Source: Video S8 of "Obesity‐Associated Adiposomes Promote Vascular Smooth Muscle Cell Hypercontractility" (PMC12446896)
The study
The authors collect adiposomes, extracellular vesicles released by fat tissue, from lean or obese people and from mice on a standard diet or with high-fat diet-induced obesity (DIO). They test what these vesicles do to small arteries and to vascular smooth muscle cells.

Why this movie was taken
It is one of a set of calcium recordings of cultured vascular smooth muscle cells (the methods describe human aortic smooth muscle cells) given mouse adiposomes under different conditions. Here the vesicles come from DIO mice and the bath contains 2 mM calcium. The cell is loaded with Fluo-4 AM, a dye that is brighter when intracellular calcium is higher. Left: grayscale fluorescence. Right: the same field in pseudocolour (no colour key in the frames). Confocal, 40x water objective, 2 frames per second; printed clock (min:s) from 00:01 to 02:29. According to the figure legend for this experiment, about 30 s of baseline is followed by 120 s with adiposomes; the addition is not marked in the first and last frames. No scale bar is visible in those frames.

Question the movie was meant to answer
Does the calcium signal in the cell change during exposure to DIO adiposomes and, if so, when and where?

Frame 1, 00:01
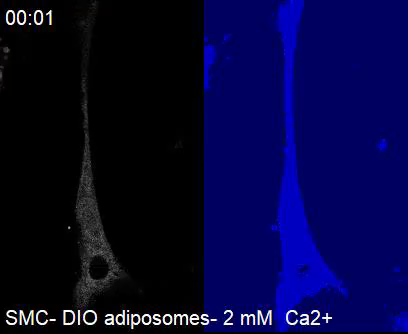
This vascular smooth muscle cell is at rest, holding its cytosolic calcium low while the bath outside contains 2 mM. In smooth muscle generally, resting calcium is near 100 nM, kept there by pumps and exchangers in the plasma membrane and by SERCA, which loads the sarcoplasmic reticulum. Calcium rises when plasma-membrane channels (voltage-gated, TRP or store-operated) open, or when IP3 or ryanodine receptors release the store. Calcium-bound calmodulin then activates myosin light-chain kinase, and the cell contracts.

The experiment asks whether DIO adiposomes disturb this balance, perhaps through surface receptors, membrane lipids or delivered cargo. Because external calcium is present, entry and store release are both possible, and this recording alone cannot separate them.

At 00:01, within the expected baseline, Fluo-4 is dim and fairly even through the broad cell body and along the slender process, with no local hot spot or wave. The process looks fainter in the grayscale view, probably because less of its cytoplasm lies in the focal plane, since single-wavelength Fluo-4 also reports dye amount and thickness. A round compartment in the cell body excludes signal; it could be the nucleus, but Fluo-4 often enters nuclei, so a large vacuole is also plausible.

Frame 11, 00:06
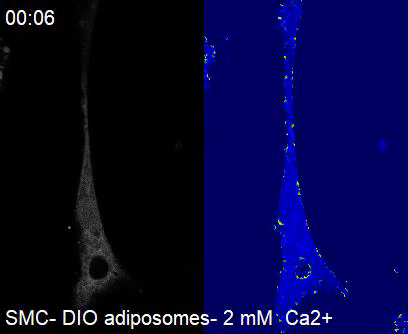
The smooth muscle cell is still holding calcium near its resting level: Fluo-4 in the grayscale view stays dim through the cell body and process, with no wave or sustained local rise. At 00:06 it should still be in baseline, so nothing here can yet be credited to the adiposomes.

The specks that appear by 00:02 in the pseudocolour view are probably not calcium sparks or local channel openings. They trace the cell margin and the rim of the dark compartment, mark nearby cells and detached material too, and have no matching flash in grayscale. The map is probably a ratio to the first frame, in which slight cell movement or focus drift makes edges look bright. Small membrane-near calcium signals cannot be fully excluded, but the cell interior barely changes.

If so, the evenness of the first pseudocolour frame came from normalisation and was not evidence of uniform calcium.

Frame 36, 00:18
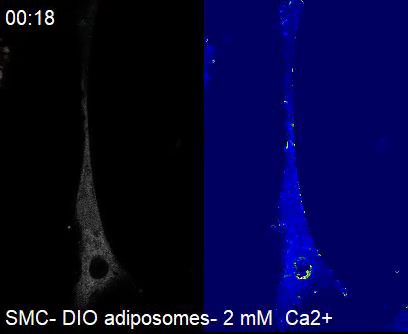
The smooth muscle cell still keeps its cytosolic calcium low and steady: through 00:18 Fluo-4 in the cell body shows no wave, transient or sustained rise. Pumps, exchangers and SERCA are presumably balancing the resting leak. This should still be baseline, so it serves as the reference for the adiposome response.

The rim of the dark compartment is the one place where the pseudocolour signal persists and thickens, mostly along one side, while many of the margin specks thin out. A local release from sarcoplasmic reticulum around this compartment is conceivable, but grayscale shows no matching bright rim. The compartment's profile narrows slightly without its centre moving, which brings dye-filled cytoplasm into places that were nearly empty at the start.

The slender process and the thin edge of the cell lose roughly a third of their signal. The cell body stays within a few percent of its earlier level, so dye bleaching or a cell-wide fall in calcium cannot explain the loss. Nearby material outside the cell fades too, which favours focus drift away from these thin parts.

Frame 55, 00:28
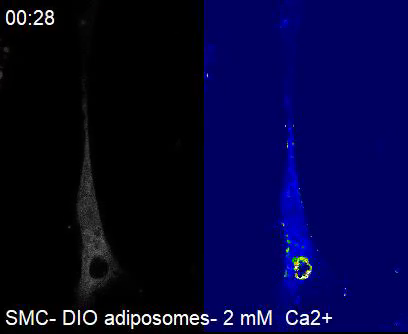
The smooth muscle cell still shows no cytosolic calcium rise as the nominal 30 s baseline ends: Fluo-4 in the cell body stays near its starting level, with no wave spreading from any site. The slender process and thin basal edge fade further, slowly at first and then abruptly from about 00:27. Because the thick cell body hardly changes meanwhile, a sudden focus shift is more likely than a fall in calcium. It comes close to the expected addition, which could have jolted the dish.

The rim of the dark compartment changes steadily, from a one-sided crescent at 00:18 to a thicker, nearly closed ring at 00:28, while small patches persist from about 00:21 in the neighbouring cytoplasm and along the nearby cell margin. A focus change could explain both trends, by cutting the compartment at a narrower level and leaving the thinnest parts of the cell; true shrinkage of the compartment is also possible. Perinuclear or perivacuolar store release remains conceivable, but grayscale shows no bright rim, and the change began before the expected adiposome addition, so it is poor evidence of a response to the vesicles.

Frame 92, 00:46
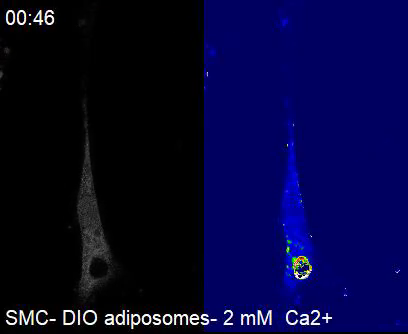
The smooth muscle cell has still not raised its cytosolic calcium, although by the legend's timing the DIO adiposomes have been present for about 16 s. Fluo-4 in the cell body stays flat through 00:46, with no transient, wave or margin-to-centre gradient to suggest channel opening or bulk store release. In smooth muscle generally, soluble agonists acting through Gq and IP3 often raise calcium within seconds of reaching the cell. Adiposomes may act more slowly, since they must diffuse to the membrane and bind or fuse, but the addition is unmarked, so delay and non-response cannot yet be told apart.

The thin parts of the cell do change: the process and basal edge reach a low at about 00:29, partly recover by 00:35, drop again at about 00:39 and then stay nearly level. The cell body follows neither dip, so these are probably focus jumps, perhaps from handling around the addition. From here on, the map understates the thin parts, because it still compares them with their sharper first frame.

The rim around the dark compartment stays strong without a lasting step at 00:30, and the patches beside it persist. Continuity with baseline makes a vesicle-triggered release there unlikely.

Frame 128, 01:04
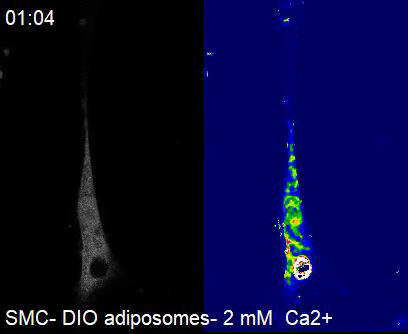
The smooth muscle cell begins its first clear calcium rise: Fluo-4 holds its earlier level through 01:01, lifts by about 5% at 01:02, and by 01:04 stands some 30-40% above its pre-rise level through most of the cytoplasm and the base of the process. Onset is therefore about 32 s after the nominal adiposome addition. All of these regions begin to brighten within about a second, too nearly together for 2 frames per second to order, so no starting point or travelling front is resolved. Entry from the bath, store release, or release amplified by entry could each produce this.

An oval in the middle of the cell body already leads, at about 70% above its own pre-rise level, and is probably the nucleus; the dark compartment is then more likely a vacuole. The hot margin and the patches beside the vacuole in pseudocolour were partly there before the rise. Measured against the preceding seconds, the cytoplasm brightens fairly evenly.

A focus shift would not lift the oval twice as much as the cytoplasm touching it, so most of this change is calcium. No contraction is evident.

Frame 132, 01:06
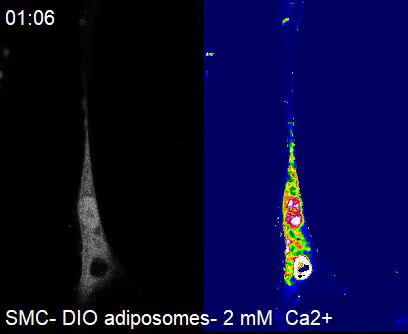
The smooth muscle cell's calcium is now climbing fast: from 01:04 to 01:06 Fluo-4 rises to about 1.6-1.7 times its pre-rise level in the cytoplasm, from the basal end to the base of the process, and the grayscale brightens with it. The vacuole rim and material outside the cell barely change meanwhile, so a focus shift does not explain the main signal.

The steepest increase is in the probable nucleus, which now stands out clearly in grayscale at about 2.6 times its pre-rise level. At rest it was no brighter than the cytoplasm around it. Cytosolic calcium diffusing through nuclear pores would fit, as would release from the nuclear envelope. In heart muscle cells the nuclear transient is set mainly by diffusion from the cytoplasm, and Fluo-4 binds calcium more tightly inside nuclei, so the brightness ratio need not equal a concentration ratio (PMC6373492).

The rise builds over seconds in place, without a clear travelling front. It follows the nominal adiposome addition by over 30 s, but its source remains unresolved, and the cell does not visibly shorten.

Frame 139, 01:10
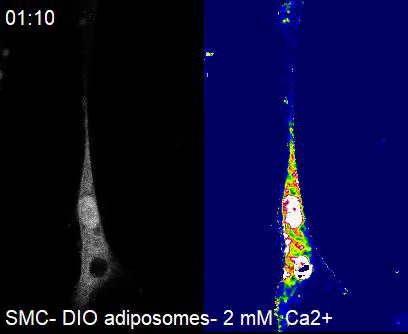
The smooth muscle cell keeps gaining calcium, so entry or store release is still outpacing SERCA and the plasma-membrane pumps about 40 s after the nominal adiposome addition. From 01:06 to 01:10 Fluo-4 climbs more slowly than in the first seconds, with no plateau, oscillation or travelling front, and the grayscale agrees.

The probable nucleus leads: separate bright patches merge until most of it reaches the top of the map, at over three times its pre-rise level, while the cytoplasm stands at about twice its own. Calcium entering through nuclear pores could explain this, but Fluo-4 often reads brighter in nuclei, so a higher nuclear calcium concentration is not established.

The basal extension and the far end of the process appear to join late in pseudocolour, at about 01:08 to 01:09. In grayscale the basal end had been rising since about 01:03, and even the dim middle and far process brighten in step with the body. The map hides this because these thin parts had lost signal since its reference frame. The rise is therefore cell-wide, with no sign of calcium spreading outward along the process. The cell still does not visibly shorten.

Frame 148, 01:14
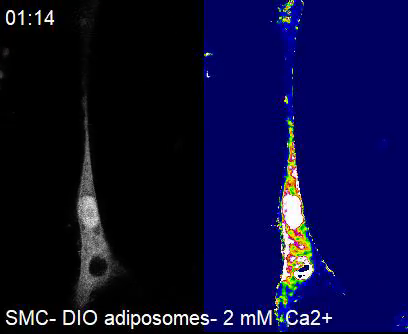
The smooth muscle cell is still gaining calcium about 44 s after the nominal adiposome addition, but more gradually, as if removal by SERCA and the plasma-membrane pumps is starting to catch up with supply. The probable nucleus fills most of the way to the top of the map by 01:13. Grayscale shows that it has not stopped there: it brightens by a further fifth between 01:10 and 01:14, to about four times its pre-rise level. The cytoplasm gains about a tenth and the base of the process somewhat more, with no oscillation or travelling front. A rise lasting at least 10 s would suit continuing entry from the 2 mM bath, but slow store release is not excluded.

Signal also strengthens along the cell margin, on one side below the nucleus and on the other above it, and along the thin lamella's edge. Calcium entry under the membrane could do this. However, the vacuole shifts slightly toward the brighter margin over the same seconds, so small cell movement or a returning focus would give the same edge pattern. Clear shortening is still absent.

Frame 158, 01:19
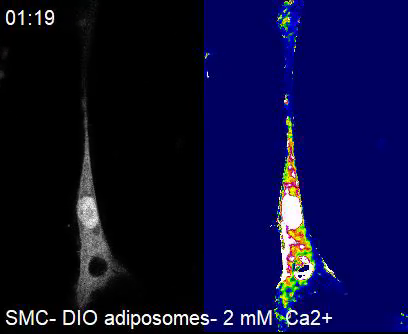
The smooth muscle cell is nearing the top of its calcium rise about 49 s after the nominal adiposome addition. From 01:14 to 01:19 the probable nucleus, held at the map's ceiling, gains only about another tenth in grayscale, half its gain in the preceding seconds. Cytoplasm between the nucleus and the vacuole levels off first, at about 01:17 and twice its pre-rise level, while that above the nucleus still edges upward. Supply and removal are probably nearly balanced: continuing entry from the bath could sustain this against SERCA and plasma-membrane pumps, as could a prolonged store leak.

The margin signals now look less like local calcium entry. Above the nucleus, the bright edge fades on one side as the neighbouring process shifts slightly toward the other, and the lamella's edge thickens as a narrow line with little change behind it. Small cell movements fit better; they could reflect weak tension, but the cell does not clearly shorten.

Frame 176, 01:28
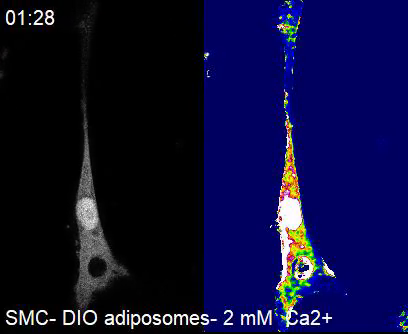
The smooth muscle cell's calcium reaches its peak and turns over in this interval. Fluo-4 tops out at about 01:20 in the cytoplasm above the probable nucleus, at some 2.4 times its pre-rise level, and at about 01:22 in the nucleus, at roughly 4.5 times. By 01:28 the nucleus has lost about 5% in grayscale, hidden by the map's ceiling, and the cytoplasm toward the vacuole about 10%, as SERCA and plasma-membrane pumps would produce if they now just exceed supply. The nucleus peaking and declining last would fit calcium that has to leave through its pores.

Meanwhile the far end of the process and the basal extension pick up patches. Calcium spreading outward is unlikely, because these parts rose with the body; a neighbouring structure also brightens, so a slow return of focus probably contributes.

The lamella's edge gradually changes from a long thin line into a shorter, thicker wedge, with a more distinct tip in grayscale. Returning focus may explain this too, since the same region was bright at the start of the recording. Local retraction or folding is possible; the cell as a whole does not clearly shorten.

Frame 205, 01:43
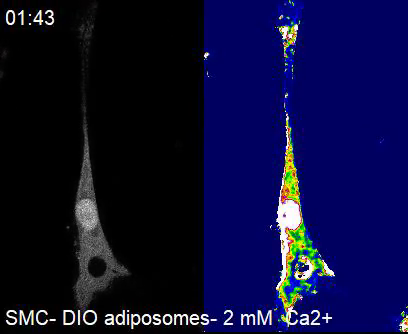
The smooth muscle cell is now lowering its calcium slowly, about 40 s after it began to rise: from 01:28 to 01:43 Fluo-4 falls gradually in the cytoplasm, both above the probable nucleus and between it and the vacuole. Removal by SERCA and plasma-membrane pumps probably now exceeds a waning supply. The cell remains above baseline, so some entry or store leak may continue. Bleaching can add only a little, since the cell body lost only a few percent during the whole first minute.

The nucleus stays at the map's ceiling apart from one persistent small spot, perhaps a nucleolus, but it dims by about a sixth in grayscale. It is declining too, hidden by saturation.

The base of the process fades with the cell body while its far end brightens and turns granular, so calcium spreading along it is unlikely. A neighbouring structure brightens too, suggesting that focus is still changing; the far process may also be starting to change shape.

The lamella's tip stays extended, which argues against retraction. A returning focus, or a slight outward shift or thickening, would better explain gain at its outer edge. The cell still does not shorten.

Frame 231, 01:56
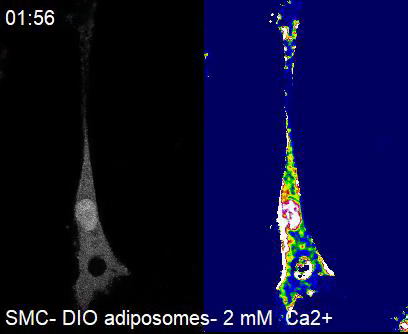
The smooth muscle cell keeps lowering its calcium, and the probable nucleus now visibly joins the cytoplasm in recovery. From about 01:47, small gaps open in the nucleus's saturated signal, and by 01:56 they have spread through much of it, while grayscale dims by about an eighth. This supports the earlier inference that saturation was hiding a nuclear decline. As the cytoplasm clears, calcium probably leaves the nucleus through its pores. Recovery is uneven: about 60% of the nuclear rise remains at 01:56, about half of the rise in cytoplasm above the nucleus, and only about 30% of that toward the vacuole. Slow exit through the pores would fit, though Fluo-4's tighter calcium binding in nuclei (PMC6373492) could prolong the signal too.

Fluo-4 continues to ebb above the nucleus and toward the vacuole, without a second rise or oscillation. SERCA and plasma-membrane pumps probably outpace the remaining entry or store leak. Calcium still appears above baseline about 86 s after the nominal adiposome addition.

The vacuole rim and one cell margin stay bright as the interior falls, favouring displacement over local calcium release. The cell does not shorten.

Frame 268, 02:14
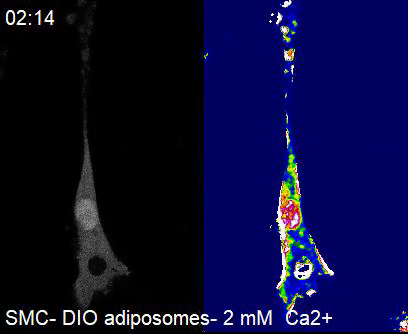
The smooth muscle cell keeps clearing calcium, with no second rise or oscillation about 104 s after the nominal adiposome addition. Fluo-4 sinks gradually from 01:56 to 02:14, first thinning between the probable nucleus and the vacuole and in the basal extension, while cytoplasm just above the nucleus stays higher. SERCA and plasma-membrane pumps probably still outpace a small remaining entry or store leak. Recovery is much slower than the rise, which might mean that supply is fading and has not simply stopped.

The nucleus drops mostly below the map's ceiling by 02:08, and its grayscale contrast with the cytoplasm softens. Its remaining saturated patches hold their places from about 02:05, so a fixed pattern from the reference frame or real nuclear structure fits better than shifting noise.

The far process meanwhile breaks its even outline: granular signal gathers into separate swellings, and one compact bead brightens between dimmer stretches while the cell body fades. Focus change alone would not readily gather signal this way, so beading or blebbing of the process is probable. In other cells, calcium rises in expanding membrane blebs (PMC7817837), but here brightness could equally reflect more dye-filled volume. The cell does not shorten.

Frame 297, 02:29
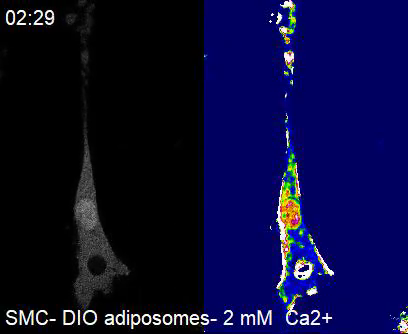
The smooth muscle cell ends the recording still lowering its calcium, with the clearest fall now in the probable nucleus. By 02:19 almost none of the nucleus reaches the map's ceiling, and by 02:29 it has dropped further, with grayscale contrast softening. Cytoplasm toward the vacuole is nearly back to its pre-rise level, while that above the nucleus is still about 1.5 times and the nucleus about 2.4 times theirs. Nuclear calcium probably drains through the pores into cytoplasm kept low by SERCA and plasma-membrane pumps. The strongest nuclear patch keeps its place, again favouring a fixed pattern, and the unchanged vacuole rim and margin fit displacement.

The bead in the far process keeps growing brighter as the body fades, so the process is probably remodelling into swellings after the calcium rise.

Overall, the cell shows one slow calcium transient: onset near 01:02, about 32 s after nominal vesicle addition, a peak between 01:17 and 01:23, and a gradual, incomplete decline, without oscillation or clear shortening. This timing is compatible with a DIO-adiposome effect, but this recording of one cell cannot by itself establish cause or distinguish entry from store release.

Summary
A vascular smooth muscle cell sets cytosolic calcium by balancing entry from the bath and sarcoplasmic reticulum release against SERCA and plasma-membrane pumps. Here the cell body kept Fluo-4 low through nominal baseline and until about 01:01. Calcium began to rise at about 01:02, across the cell body and process base within roughly a second, without a resolved starting point or travelling front. The probable nucleus already led at 01:04. Fluo-4 peaked between 01:17 and 01:23, at about 2 to 2.4 times its pre-rise level in the cytoplasm and about 4.5 times in the nucleus.

Calcium then cleared slowly and unevenly. By 02:29 cytoplasm near the vacuole was almost back, while the nucleus was still about 2.4 times its pre-rise level. There was no oscillation, second transient or clear shortening. From about 01:43 the far process became granular and then gathered into beads. The bright vacuole rim and margins most likely reflect displacement or focus change; the thin parts lost signal abruptly at 00:27 to 00:29 while the cell body stayed steady.

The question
Yes, calcium changes during the nominal exposure: Fluo-4 is low at 00:46, rising from 01:02, highest near 01:20, still raised at 01:43 and partly recovered at 02:29. Grayscale confirms the map. Onset comes about 32 s after the expected addition. The rise fills the cell body and the base of the process and is largest in the probable nucleus. The dim outer process seems to rise in step, but focus changes make its size uncertain.

The movie alone does not show that DIO adiposomes caused the rise, because addition is unmarked and only one cell is followed. The companion recordings help. A cell given vesicles from standard-diet mice showed only a slow climb, to about 1.3 times its start by the end. A cell given DIO vesicles without bath calcium showed no rise. A thapsigargin-treated cell with 2 mM calcium rose at nearly the same time as this one, to about 3.3 times its start. Together they favour calcium entry from the bath over release from a SERCA-filled store. Each is a single cell, and thapsigargin can itself promote store-operated entry, so this is support and not proof.

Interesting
1. The probable nucleus brightens most and recovers late. In heart muscle cells, nuclear calcium follows the cytoplasm mainly through pores, and Fluo-4 binds calcium more tightly in nuclei (PMC6373492). I am confident of the signal difference but unsure of the concentration difference. Nuclear calcium could influence transcription, for example through CREB. A nuclear stain with nuclear- and cytosol-targeted calcium sensors would test this.

2. After an apparent delay of about 32 s, most of the rise takes under 15 s, but recovery is incomplete over a minute later. Slow vesicle binding followed by lingering entry is one guess; spontaneous activity or a handling effect is another. Bleaching matters little here, because the cell body lost only about 5% in the first minute. Marked addition, labelled vesicles, vehicle, and channel blockers in many cells would separate these.

3. The far process beads as calcium recovers, and beads also grow along the process of a cell given vesicles from an obese person. Calcium-triggered loosening of the cortex or membrane blebbing is a guess; phototoxicity is a rival, and focus may add to the effect here. Membrane and actin markers in vehicle-treated cells would test it.

4. The cell does not clearly shorten. Calcium may stay below the contractile threshold, the cultured cell may have lost contractile proteins, or adhesion may allow tension without shortening. Traction-force imaging with phospho-myosin light-chain staining would test this.

